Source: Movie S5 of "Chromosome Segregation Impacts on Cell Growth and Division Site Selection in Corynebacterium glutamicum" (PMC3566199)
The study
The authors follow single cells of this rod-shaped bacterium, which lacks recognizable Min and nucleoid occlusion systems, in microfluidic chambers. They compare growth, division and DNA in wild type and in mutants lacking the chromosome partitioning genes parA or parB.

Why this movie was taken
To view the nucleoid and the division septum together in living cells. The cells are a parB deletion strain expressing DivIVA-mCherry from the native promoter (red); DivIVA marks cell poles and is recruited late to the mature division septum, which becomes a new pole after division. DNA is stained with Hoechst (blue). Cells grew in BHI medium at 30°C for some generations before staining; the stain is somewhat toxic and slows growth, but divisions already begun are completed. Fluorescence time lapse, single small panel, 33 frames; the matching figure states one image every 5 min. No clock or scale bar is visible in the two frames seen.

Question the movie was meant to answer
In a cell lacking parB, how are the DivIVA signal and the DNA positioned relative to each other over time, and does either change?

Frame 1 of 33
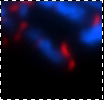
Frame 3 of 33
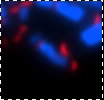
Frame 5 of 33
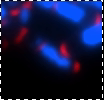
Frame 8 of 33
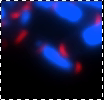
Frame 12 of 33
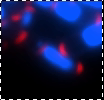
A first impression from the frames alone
DivIVA builds up while DNA is still present on both sides of the septal site. Seen: DivIVA at the band rises mostly in the first 50 min or so, while Hoechst remains on both sides, and a remnant persists well after the rise flattens. Inference: DivIVA recruitment does not wait for a DNA-free septal plane, so chromosome clearance is not a precondition. DNA may clear during or after septal maturation rather than DivIVA choosing a DNA-free place. The order matters because the species lacks recognizable nucleoid occlusion. Blur could make DNA beside the septum look as if it crosses it.

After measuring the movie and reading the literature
Division protein arrives before DNA has cleared
In one tracked bacterium lacking the chromosome-sorting protein ParB, a late division-site protein sits at the new wall and brightens while DNA still lies on both sides of it, which the source paper itself already shows and states.

What could not be tested comes first. The movie cannot show whether DNA passes through the septum, when the septum closes, or what wild-type cells do. Blue is clipped in the main nucleoid, there is one focal plane and no membrane marker, and the three other movies opened carry no DNA signal. The evidence is one fully trackable septum, plus a weaker band cut by the top edge that also brightens with blue on both sides.

Corynebacterium glutamicum has no recognised system keeping the division machinery off DNA. The first reader saw DivIVA, a late septal protein that marks the future pole, build up while DNA remained on both sides.

The overlap is real. At frame 1 DivIVA is already a band with DNA on both sides. The outer DNA is a distinct object in frames 1, 3 and 4, detectable to frame 18, farther out at frames 20-21 and gone by frame 25 while the main nucleoid stays bright. Glare would not do that.

The build-up is less secure than I first wrote. Raw septal red triples from frame 1 to 12. Three other DivIVA spots hardly change, but the left bar nearly doubles and the top-left spot rises 1.4 fold by frame 12. Septal gain at frame 12, scaled to frames 1-2, is 1.92 fold against the three stable spots, 1.67 against all five and only 1.17 against the left bar. The left bar also changes shape, so it is not a clean reference, but focus or tilt may contribute. The rise slows after frame 12 without stopping.

The reading is partly supported. Early arrival of DivIVA fits this cell. By eye, frame 1 matches about 25-30 min of Figure 3 (inference), so the movie may show maturation after closure. That clearance is no precondition in general was not tested; nor were pumping or cutting.

Figure 3 supplies the missing start: a thin DivIVA line across a large DNA mass at 5-10 min. The authors say DivIVA is recruited to a septum "which has assembled over the chromosome", and report constriction over DNA in 10.5% of parB septa. A 2014 review says the divisome often assembles over unsegregated DNA in this species. Figures 1, 2 and S1 and Table 1 add no DNA time course.

The finding is therefore the stated message of the source figure. What remains new is an intensity curve from one cell, whose size depends on the chosen reference.

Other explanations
(1) The outer DNA was already sealed off, and the movie shows late maturation only. For: DivIVA is present at frame 1 and, by eye, frame 1 resembles Fig. 3 at about 25-30 min (inference). Against: closure is not visible either way. About 50% for frames 1-12; compatible with early arrival before them. (2) Focus, tilt or merging of spots explains much of the brightening. For: left bar rises 1.94 fold and top-left spot 1.40 fold by frame 12; septum/left bar is 1.01-1.34 in frames 3-12; whole-field red also rises to frame 18. Against: three spots barely rise, and the left bar visibly changes shape from two spots to one. About 30%; my earlier 'under 5%' was wrong. It does not remove the overlap of DivIVA and DNA. (3) Outer blue is glare: separate peaks, displacement at frames 20-21 and loss while the main body stays bright speak against; under 5%. (4) DNA lies beside or above the septum and does not cross it: not excluded by one focal plane; about 15%. (5) Hoechst toxicity slows DNA clearance relative to septation: not excluded; the authors say the stain impairs growth.

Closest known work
Nearest: PMC3566199 (source, opened by passages): same cell and same claim; left over as new is only an intensity curve for one cell, and that depends on the reference. PMC3989709 (opened by passages): review stating that the divisome often assembles over the unsegregated nucleoid in C. glutamicum and M. tuberculosis, and the Z-ring before complete segregation; differs in being about the divisome/FtsZ and not timed DivIVA. PMC11898615 (opened by passages): FtsK reaches the septum in the last quarter of the wild-type cycle and earlier without smc; other protein and strain. PMC12393619 (opened by passages): lipid-binding domain of DivIVA/Wag31 suffices for septal recruitment; order relative to DNA not found in the passages read. PMC7858058 (abstract only): B. subtilis Noc does not prevent new FtsZ rings over the chromosome.

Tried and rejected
Three-spot reference alone: too favourable; with all five structures the frame-12 gain falls from 1.92 to 1.67, and against the left bar to 1.17. Blue at the septal plane as a measure of DNA crossing: dominated by the clipped nucleoid edge. Axial peak detection for the remnant missed it in many frames; a two-dimensional blob filter found it. Septum-to-pole distance as a clock for matching to Fig. 3: nearly constant. Other movies as controls: no DNA channel. Figure files for numeric measurement: none in the sandbox.

